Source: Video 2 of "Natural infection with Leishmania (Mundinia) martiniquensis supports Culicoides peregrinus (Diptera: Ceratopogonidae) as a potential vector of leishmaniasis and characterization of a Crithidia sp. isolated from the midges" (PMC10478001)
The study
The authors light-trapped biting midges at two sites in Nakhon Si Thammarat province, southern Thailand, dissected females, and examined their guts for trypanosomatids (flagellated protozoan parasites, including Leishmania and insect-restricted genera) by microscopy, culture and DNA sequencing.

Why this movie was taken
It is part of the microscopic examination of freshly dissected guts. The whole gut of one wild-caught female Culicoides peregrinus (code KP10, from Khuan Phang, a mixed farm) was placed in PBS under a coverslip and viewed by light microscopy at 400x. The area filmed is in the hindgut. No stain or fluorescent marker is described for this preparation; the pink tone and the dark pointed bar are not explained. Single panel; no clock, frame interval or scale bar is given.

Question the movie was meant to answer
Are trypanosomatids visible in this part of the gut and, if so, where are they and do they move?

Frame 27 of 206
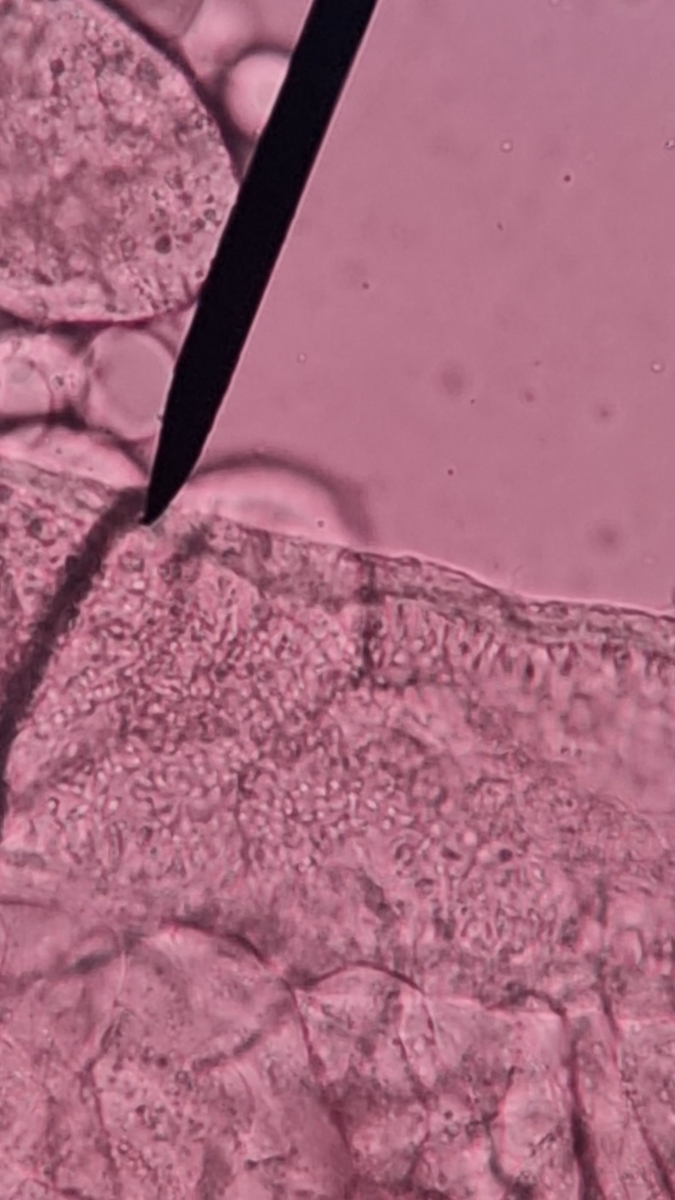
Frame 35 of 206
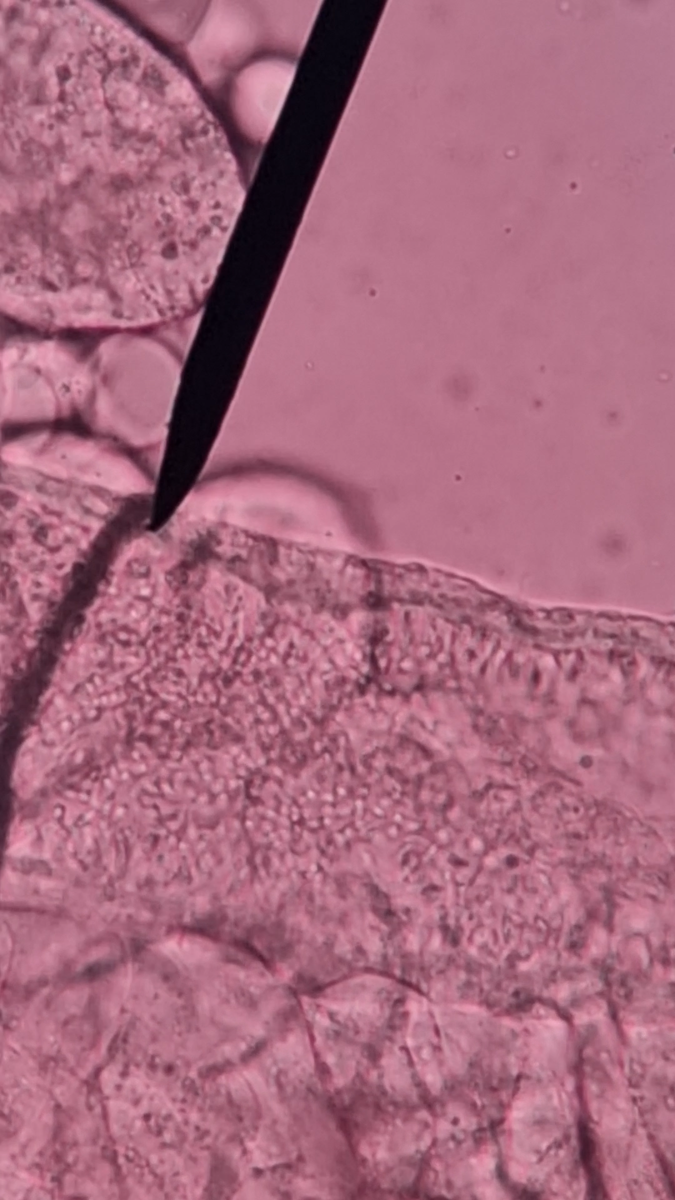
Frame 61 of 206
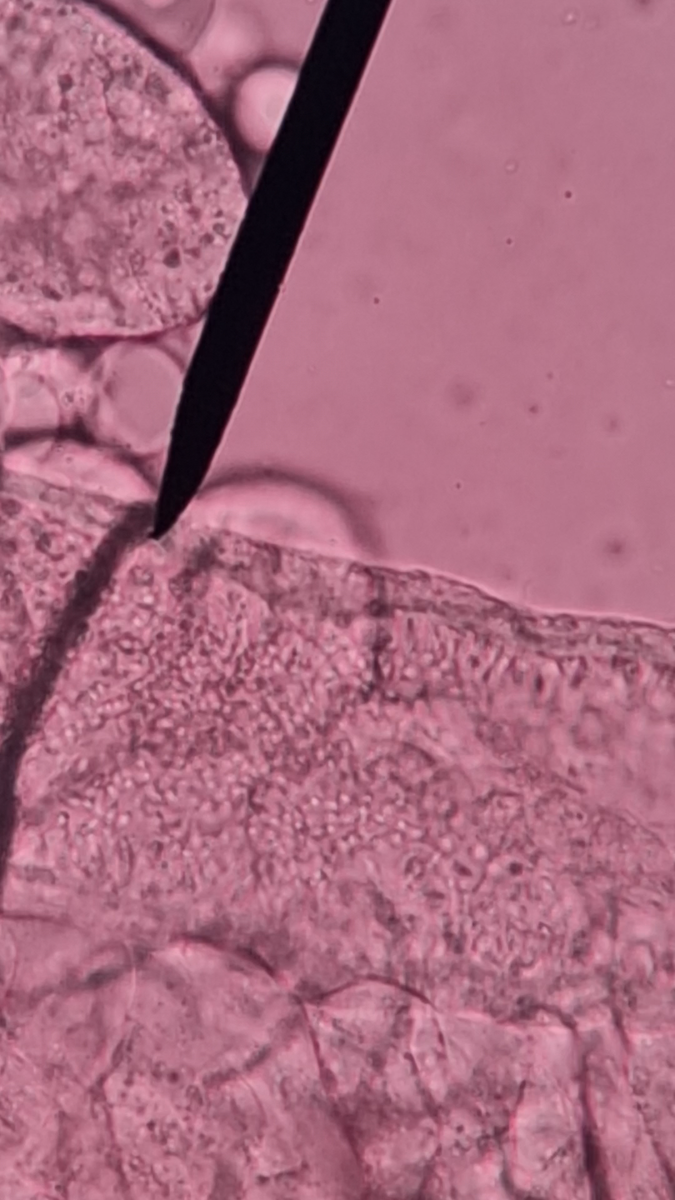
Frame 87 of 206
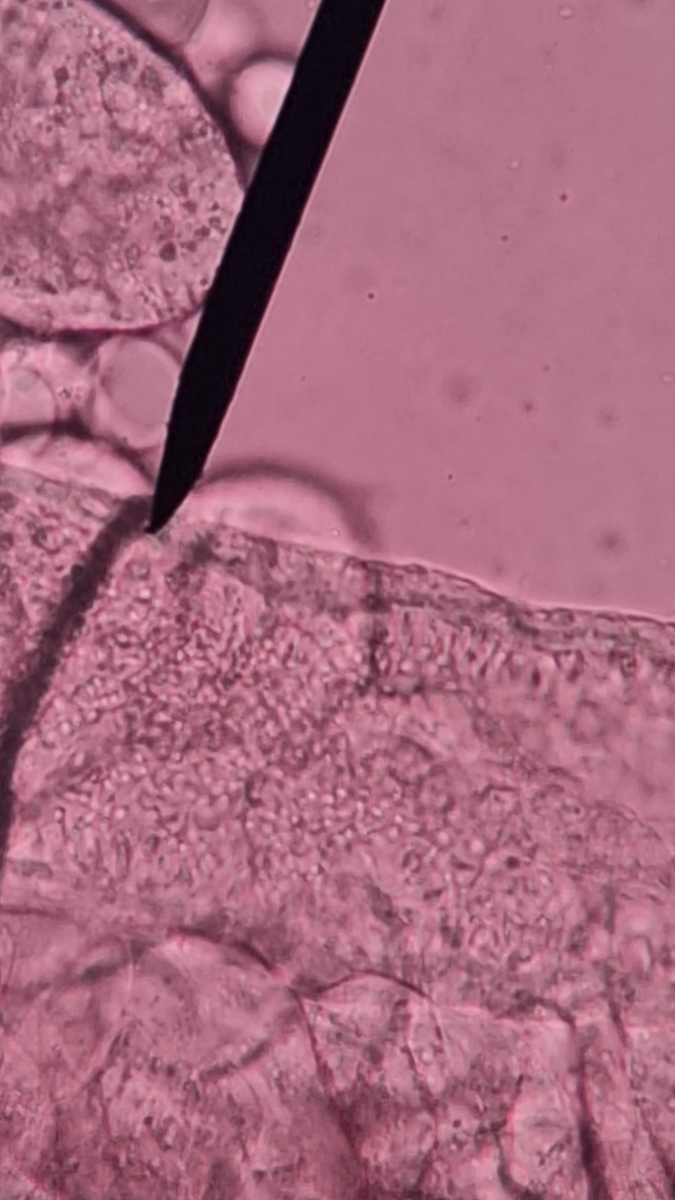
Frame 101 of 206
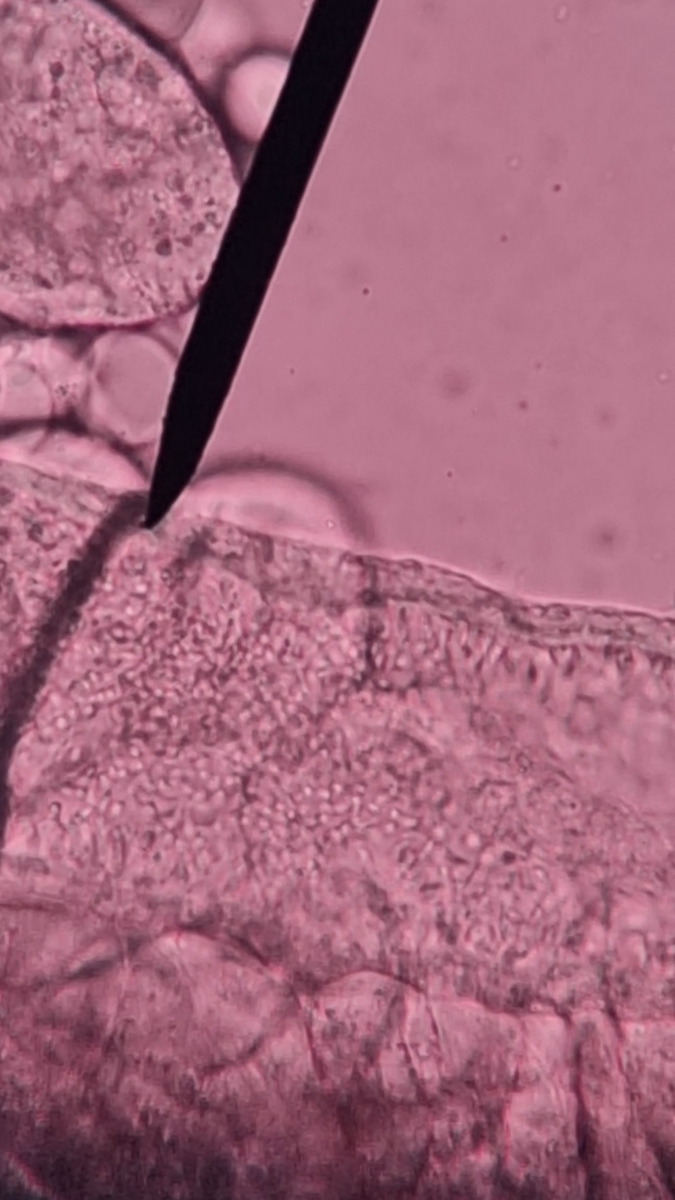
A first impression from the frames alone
One dark body alternates rest and reorientation, round and slender, without leaving its site. Seen (notes): the body jumps by about its own width in one frame, rests near frames 124 to 144, lies along the strand around 188 to 190, stands across it around 196 to 201, then becomes compact by 206. Smaller free PBS specks move much less per frame. Inference: an elongated cell tethered near the strand, possibly by its flagellum, swinging and tipping end-on with intermittent beating. This is the best single-cell motility evidence. Identity is uncertain across brief losses, and two bodies or a snagged passive body could mimic it.

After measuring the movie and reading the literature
One gut parasite wriggles without leaving its spot
In one clip of the dissected hindgut of a wild biting midge, one dark, parasite-like body turns and shifts between round and slender outlines, pauses, and moves again within a small area, although it may not be the same individual all the way through.

Three tests the strongest reading needs could not be run: this movie shows no flagellum, no clock and no passive particle in the same pocket. A fourth, the fixed pivot, came out against it.

What remains concerns one body, in one movie, from one midge. The hindgut is crowded with trypanosomatids, and most show little movement. Seven spots move above background; only this one resolves as a body. After drift correction it appears as a dark disc, an oval or a thin rod of about 30 by 6 px, changing within a few frames. Discs are darker, which suits a rod tipping end-on. Focus could contribute, and the paper's cultured Crithidia include truly round cells, but such rapid reversals fit tipping better than changes of form.

Its motion looks active. In frames 104-112 and 124-147 it moves about 0.4-0.5 px per frame. In 1-66 and 148-206 it moves about 3 px per frame, with 14 of 128 turns above 30 degrees. The contrast survived all nine tracker settings. Static synthetic bodies in the same tissue moved only 0.2-0.3 px, though one gave a false turn of 23 degrees. Eight of nine smaller free specks stepped 0.6-0.8 px; the ninth track was poorly held. Specks wander ever further, whereas the body's squared displacement flattens by about ten frames, so it is confined.

A lasting tether is not supported. Positions fill a patch, not an arc, and the long axes often miss the fitted point by 10 px. One short episode, 197-201, shows a tip held within about 2 px and then released. Trapping with brief contact fits as well.

One individual is also unproven. The body fades several times before frame 48, its site shifts 20 px, and unbroken runs are short. A second dark part in 24 frames lies along the strand, but successive cells remain possible.

Video 1 cannot test repetition, because its cells are too crowded.

The paper already says this video shows Crithidia movement and prints the field as a still. Rotating beats are known in Leishmania, transient adherence in trypanosomatids, and rounding on attachment in cultured Crithidia. What is left as new is a measurement of one active, confined hindgut body: ordinary parasite motility, well seen once.

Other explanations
1. Fixed flagellar tether or pivot (first reader). For: confinement; long axes pass nearer a common point than shuffled axes (median 2.1 px, null 2.7-4.0); lower tip held within about 2 px in 197-201, released at 202. Against: 90th percentile miss 10.6 px; circle fit leaves 4.0 px rms; positions fill a patch, not an arc. Of the 7 episodes examined by endpoints, in the moving slender ones only 197-201 shows a held tip; the low spread in 124-148 and 202-206 is simply rest. About 20%.
2. Two bodies taking turns. For: gaps and the 20 px site shift. A second dark part appears in 24 of 206 frames, but each lies on or beside the strand, as it shifts or bends. That does not exclude successive bodies. About 25%.
3. Passive debris, or debris pushed by an unseen cell. Against: steps and turns above free specks, with pauses. No passive particle in the same pocket was available. About 7%.
4. Drift, focus or compression artefact. Against: 0.1 px jitter and the synthetic control. For caution: the detector fired in 4% (clear right), 16% (below) and 33% (wall) of control frames, against 100% at the body. <2%.
5. Strand is a second cell or flagellum. Its tip varies by SD 2 px, but overlap contaminates this. Cannot tell.

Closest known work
Nearest: PMC10478001 (opened, same movie): already reports Crithidia movement in this hindgut. Left as new: only the measurement of one body's bursts, pauses and confinement. 
PMC11520290 (passages opened): C. fasciculata in culture makes sustained contact by its anterior end, then shortens its flagellum and rounds. Same: related organism at a surface. Differs: in vitro and a lasting change, whereas here outlines reverse within a few frames. 
PMC10734937 (passages opened): review separating transient flagellar adherence from stable attachment. Same: allows a brief hold. Differs: no such motion record. 
PMC7595685 (passages opened): Leishmania switches to a base-to-tip beat that rotates the cell. Same: explains turning in place. Differs: another genus, free cells, flagellum resolved. 
PMC9229786 (passages opened): attached and unattached Crithidia in bee rectum; fixed TEM. 
PMC8238501 (abstract opening only): Leishmania run-and-tumble.

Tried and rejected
Permanent pivot: came out against. Arc of positions: against. Free passive motion: against, by 8 of 9 specks. Tracker noise: against, by 9 settings and static synthetic bodies. Two similar bodies at once: not found, but successive bodies not excluded. Strand bending: not separable from overlap. Other 6 hot spots: motion present but not resolvable as cells. Could not be run: physical speed, beat frequency, flagellum detection, a passive particle in the same pocket. A check returned no output and was rerun as checks.

